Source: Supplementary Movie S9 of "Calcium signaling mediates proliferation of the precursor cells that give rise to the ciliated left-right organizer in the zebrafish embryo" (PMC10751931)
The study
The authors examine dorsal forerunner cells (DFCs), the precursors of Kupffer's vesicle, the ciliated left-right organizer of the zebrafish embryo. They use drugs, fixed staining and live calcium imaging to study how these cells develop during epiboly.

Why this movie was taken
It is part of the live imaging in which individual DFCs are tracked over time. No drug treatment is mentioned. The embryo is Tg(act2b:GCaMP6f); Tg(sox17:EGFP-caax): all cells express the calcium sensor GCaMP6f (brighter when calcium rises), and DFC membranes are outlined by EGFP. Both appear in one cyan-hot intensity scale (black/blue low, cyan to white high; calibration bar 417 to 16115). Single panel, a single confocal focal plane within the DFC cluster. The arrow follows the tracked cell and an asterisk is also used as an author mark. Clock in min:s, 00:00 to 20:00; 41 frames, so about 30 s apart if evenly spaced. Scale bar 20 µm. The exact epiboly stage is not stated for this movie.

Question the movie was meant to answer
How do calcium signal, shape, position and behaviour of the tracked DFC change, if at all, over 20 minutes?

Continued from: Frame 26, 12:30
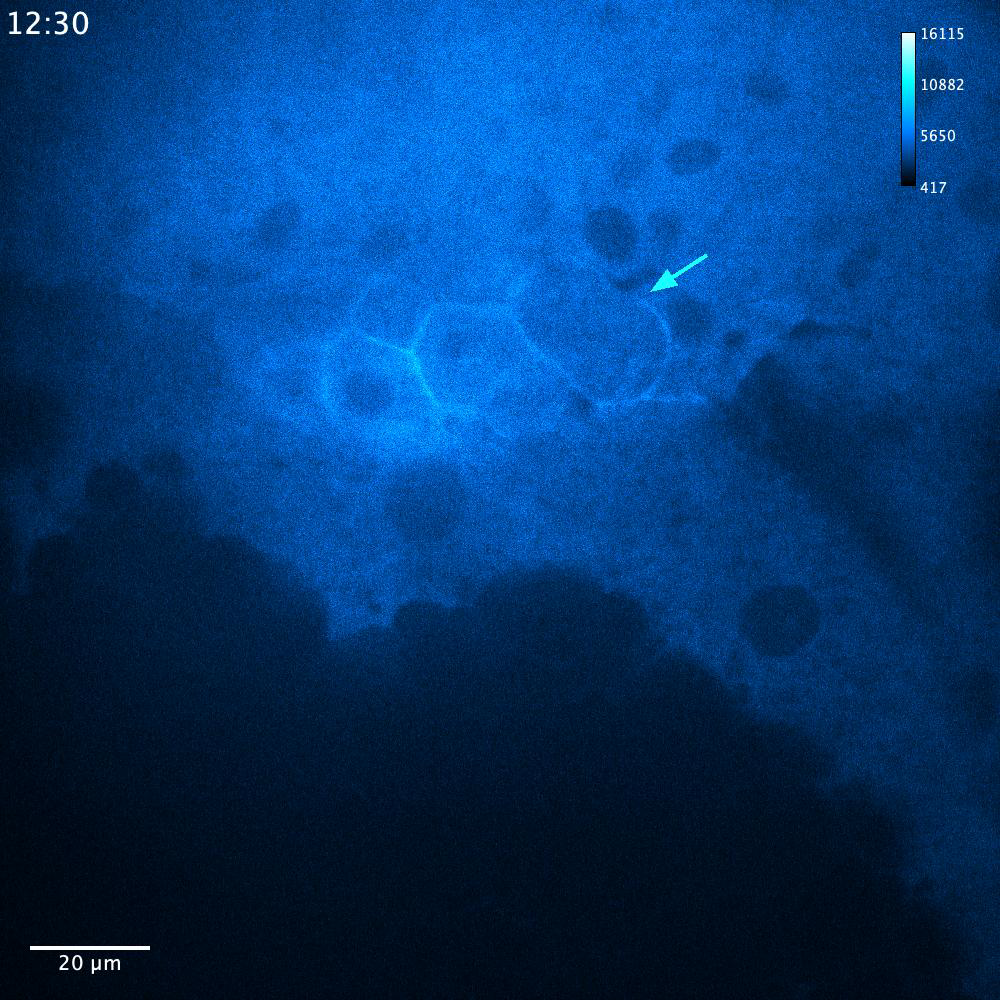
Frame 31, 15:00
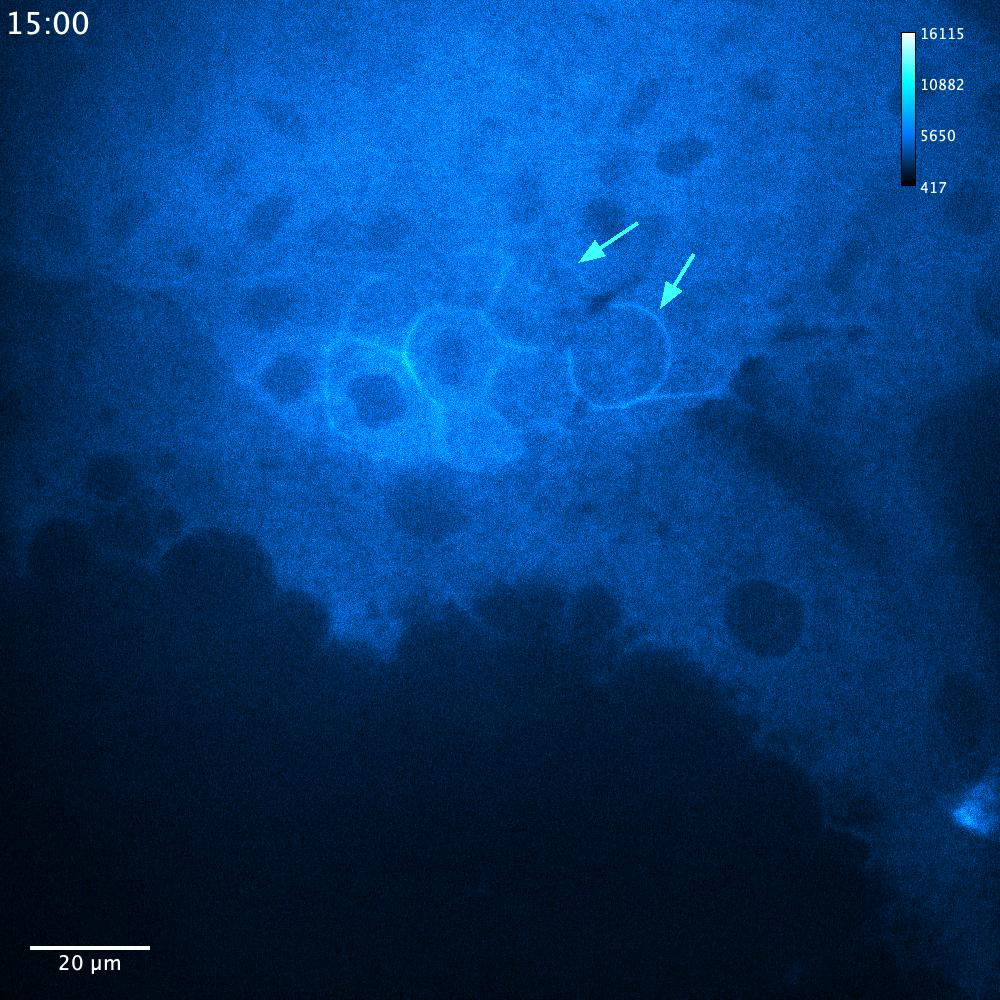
The tracked DFC completes its division. Its outline is pinched at 13:00, by 13:30 two rounded lobes lie side by side with a cleft cutting in from the animal border, and by 14:30 the yolk-side lobe is almost fully enclosed. This is roughly 12 minutes after the nuclear calcium peak. Anaphase probably began around 12:30, so the tapering noted then now looks like real elongation rather than mainly a focal shift. An actomyosin ring presumably drove the cleavage. The daughter nearer the yolk becomes a nearly circular cell about 17 µm across, close to what halving a 22 µm sphere predicts. Its sister, on the animal side, blurs after 14:00, probably leaving the plane. Neither shows a distinct nucleus yet, and both remain beside other DFCs.

GCaMP6f shows no surge during furrowing or separation, so the only rise detected in this cell is the nuclear one before it fully rounded. The wedged cell does not flash either. The swollen-tipped process beyond the cluster is back at 13:00, so focus explains its earlier loss. At 15:00 a sharply bounded signal appears far from the cluster near the yolk, probably another calcium transient in an enveloping-layer cell.

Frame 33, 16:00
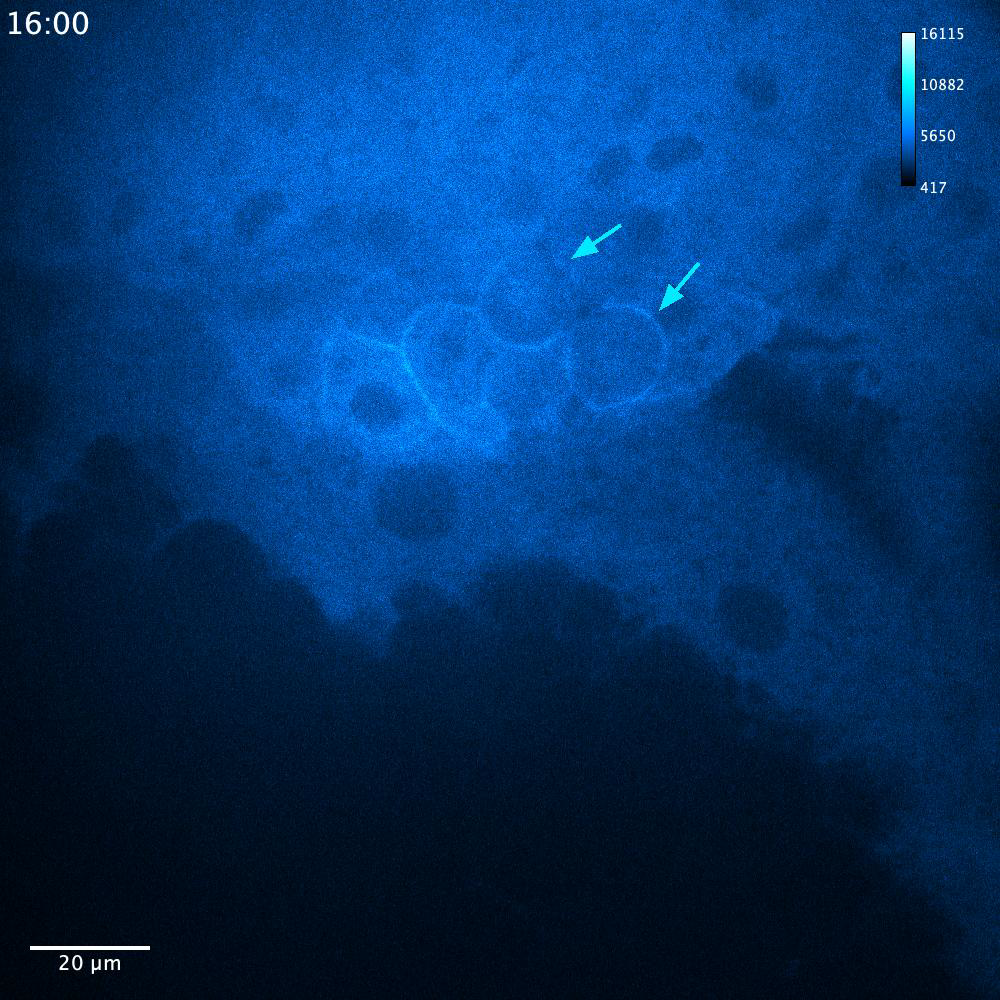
Both daughters of the tracked DFC are now rounded cells of similar size, so the division looks roughly equal. The animal-side daughter, only partly outlined at 15:00 and 15:30, shows a curved EGFP-caax border at 16:00 that implies a diameter near 16-17 µm, matching its sister. Nuclei and yolk edges change focus in the same frame, so this cell has probably come back into the plane rather than just rounded up; that supports the earlier idea that it had left it. The sisters lie almost touching and against other DFCs, so division has added a cell without visibly loosening the cluster.

Neither daughter shows a clear nuclear shadow about 2.5 minutes after separation. Their envelopes may still be rebuilding, or the nuclei may lie out of focus. GCaMP6f stays low in both, and the wedged cell does not pulse.

The distant flash near the yolk is gone by 15:30, which fits another brief calcium transient, probably in an enveloping-layer cell, with no matching rise in the DFCs.

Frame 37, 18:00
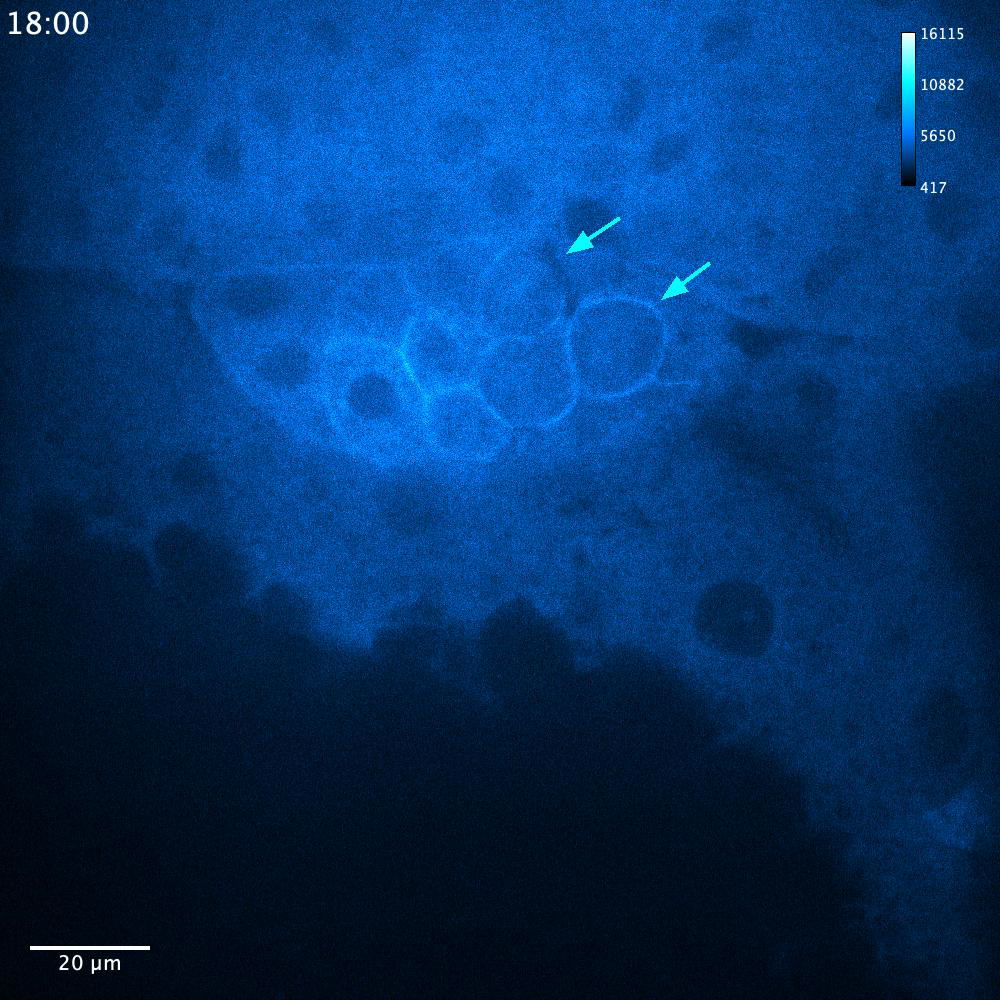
The two daughters have finished separating but have not yet visibly returned to interphase: both are still rounded about 4.5 minutes after they first appeared as separate cells. The yolk-side daughter is about 16.5 µm across, its EGFP-caax outline staying traceable as the focal plane shifts, yet it shows no distinct nuclear shadow in any of these planes, only a slight off-centre dimness by 18:00. Its envelope may still be rebuilding, or the new nucleus may be too small or not yet clear of GCaMP6f. The animal-side sister stays partly outlined throughout, most fully at 17:30-18:00. Both remain beside other DFCs, with low, even calcium signal.

By 18:00 a small DFC outline about 12 µm wide closes where the wedged cell's rounded part lay, so it is probably that cell cut by the plane rather than a new protrusion. Tissue edges and a yolk syncytial nucleus sharpen too, so this is probably focal change, not cluster remodelling.

No DFC fires a calcium transient. Near the yolk a weaker bounded signal appears at 18:00, close to where one flashed at 15:00, so the same enveloping-layer cell may be pulsing again.

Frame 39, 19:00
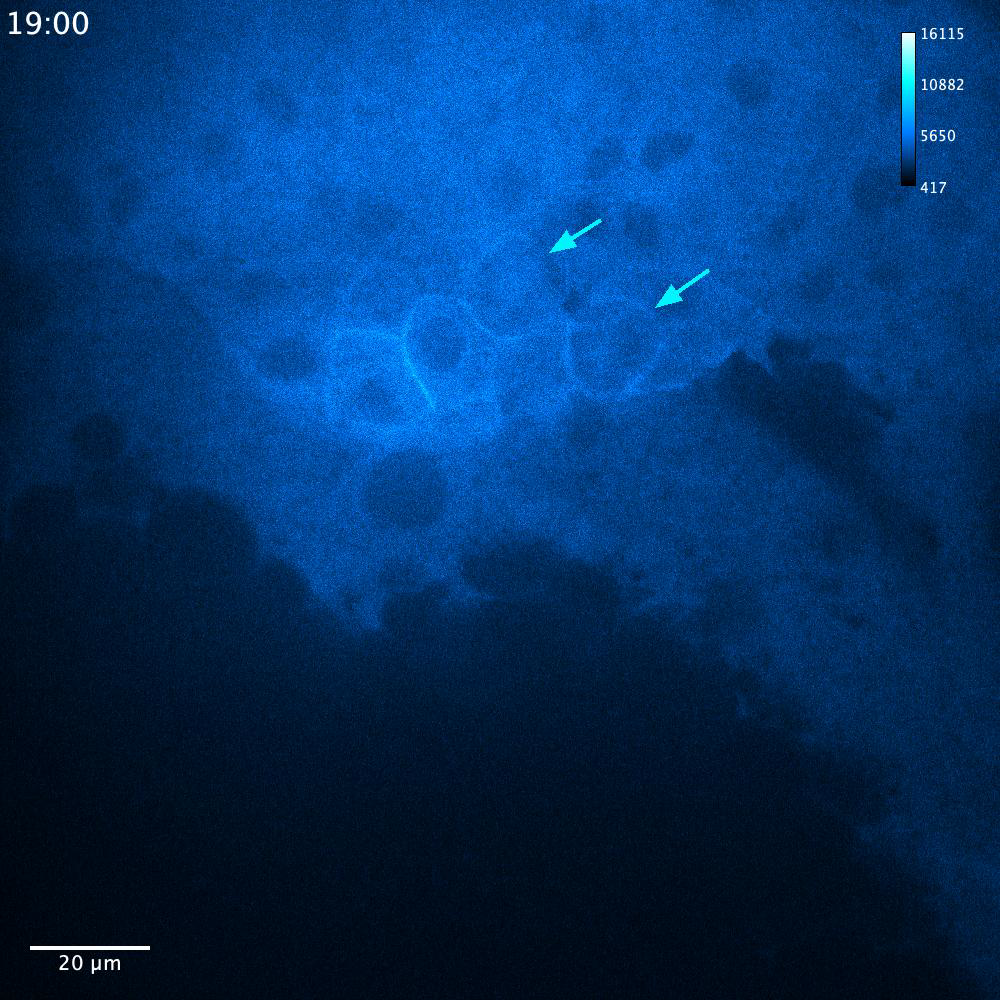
The yolk-side daughter may be starting to rebuild its nucleus. The faint shadow seen off-centre inside it at 18:00 is still in the same place at 19:00, about 5.5 minutes after separation, as expected if a reforming envelope begins to exclude GCaMP6f. It is only about 9% dimmer than the cell as a whole and the plane is moving, so this is tentative. Both sisters remain roughly rounded beside DFC neighbours; their dimming outlines, the animal-side one first, do not show respreading.

Focus explains most other changes. One yolk syncytial nucleus fades by 19:00 while another, about 14 µm across, sharpens just vegetal to the cluster, and the small closed-outline DFC disappears. A dark gap beyond the yolk-side daughter becomes sharply bounded, probably a space or yolk-filled region entering the plane. The thin EGFP-caax line running from that daughter toward the gap could be a protrusion or a neighbour's edge.

No DFC shows a calcium transient, so the daughters' calcium stays low and the wedged cell has been quiet since 09:00 at this sampling.

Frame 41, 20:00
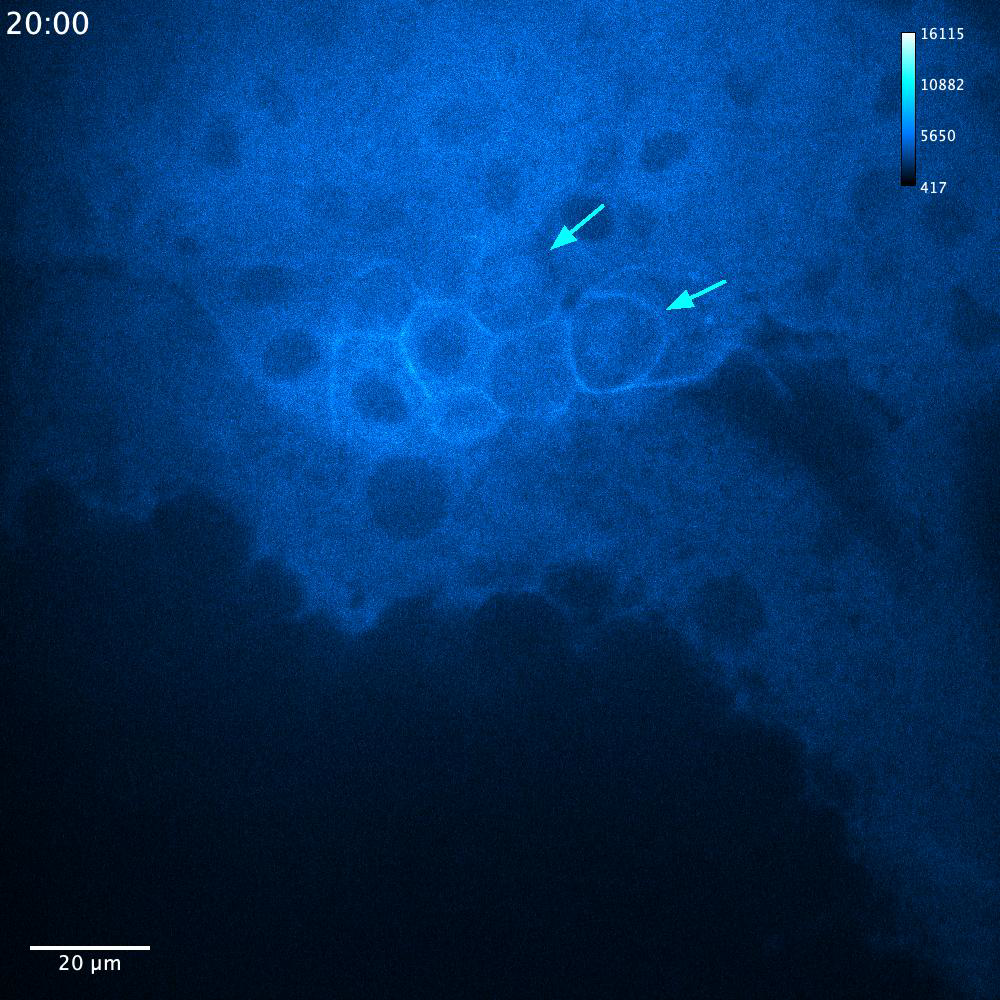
The daughters remain rounded to the end, with no sign yet of relaxing from their mitotic shape. The yolk-side daughter is about 16.5 µm across and as close to circular at 20:00 as at 18:00; its slight flattening against the neighbouring DFC was already present then, so it does not show falling cortical tension or respreading. The off-centre dimness inside it persists about 6.5 minutes after separation, perhaps a small nucleus reforming, but it is still not a clear one. Its animal-side sister, only partly outlined, shows none either.

The line running from the yolk-side daughter now closes around an adjacent cell, so it is more likely a neighbour's edge than a protrusion of the daughter. Beyond that cell a thin process about 10 µm long reaches into the dark gap. The small closed-outline DFC also returns, so focus explains its earlier loss.

No DFC fires a calcium transient. Over 20 minutes, the tracked cell has shown one brief nuclear calcium rise at 01:30, rounded, divided and kept its daughters in the cluster, while the wedged cell pulsed repeatedly early on without dividing in view.

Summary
Dorsal forerunner cells keep their cohesion while individual members divide or signal. With interphase nuclei that exclude GCaMP6f and EGFP-caax on the membranes, both processes can be followed. The tracked DFC starts angular, with a pale nucleus (00:00). Its nuclear shadow disappears by about 01:00, and at 01:30 the nuclear territory becomes about 10% brighter than the cytosol, a brief rise that is gone by 02:30 and best read as a nuclear calcium flux. By then the cell is a sphere about 22 µm across. It stays rounded for roughly ten minutes, probably while the spindle aligns unlabelled chromosomes. It pinches at 13:00, is deeply cleft at 13:30 and forms two similar daughters, each 16-17 µm across, presumably cleaved by an actomyosin ring. At 20:00 both are still rounded against DFC neighbours, with no clear nucleus.

A small wedged DFC behaves differently. It is bright at 00:00 and flashes at 05:00 and 08:30, each time for about a minute or less, probably as calcium enters the cytosol and is then pumped out. Its neighbours do not follow. Shifting focus accounts for much other apparent remodelling, including the rounded outline that comes and goes beside it.

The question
The tracked DFC changes markedly in shape and behaviour: after a transient nuclear calcium rise (01:30) it rounds (by 02:30), divides (13:00-14:30) and leaves two rounded daughters. It drifts only modestly along with the cluster, and division leaves the daughters side by side within it. Its cytosolic signal stays low and even throughout, including furrowing and separation.

The order, nuclear calcium before full rounding and division, fits a role for calcium in mitotic entry, and calcium transients occur at mitosis in sea urchin eggs (PMC3681939). One cell does not show cause, and the envelope opening at about the same time also changes where GCaMP6f can go, although leakage alone would not make the nucleus brighter than the cytosol. A transient under 30 s, or one outside the single plane, could be missed, and membrane EGFP shares the channel.

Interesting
First, calcium in two cells of one cluster goes with different outcomes: a weak nuclear rise precedes division, while three stronger cytosolic pulses in the wedged DFC lead to no division in view and do not visibly excite neighbours. The authors' parallel focal plane of this embryo (Movie S8) shows a cell at the same position flashing at the same three times with its nucleus staying dark. I am confident of the pulses but not of their cause. Nucleus-targeted and cytosolic sensors in different colours, with store- or channel-blocking drugs, would test whether location decides the outcome.

Second, sharply bounded flashes appear vegetal to the cluster at 04:00, 07:00, 11:30, 15:00 and 18:00, the last two in nearly the same place. They are probably transients in single enveloping-layer cells; at 11:30 the parallel plane shows one whole nucleated cell flashing. Tension at the epiboly front might drive them; layer-specific GCaMP and local laser cuts could establish source and trigger.

Third, the daughters remain rounded about 6.5 minutes after separation, one with only a faint off-centre dimness where a nucleus may be reforming. Slow mitotic exit could briefly limit spreading and adhesion in the cluster, but focus may hide small nuclei. My confidence is low; histone and lamin reporters in 3D, imaged for longer alongside non-DFC divisions, would settle it.

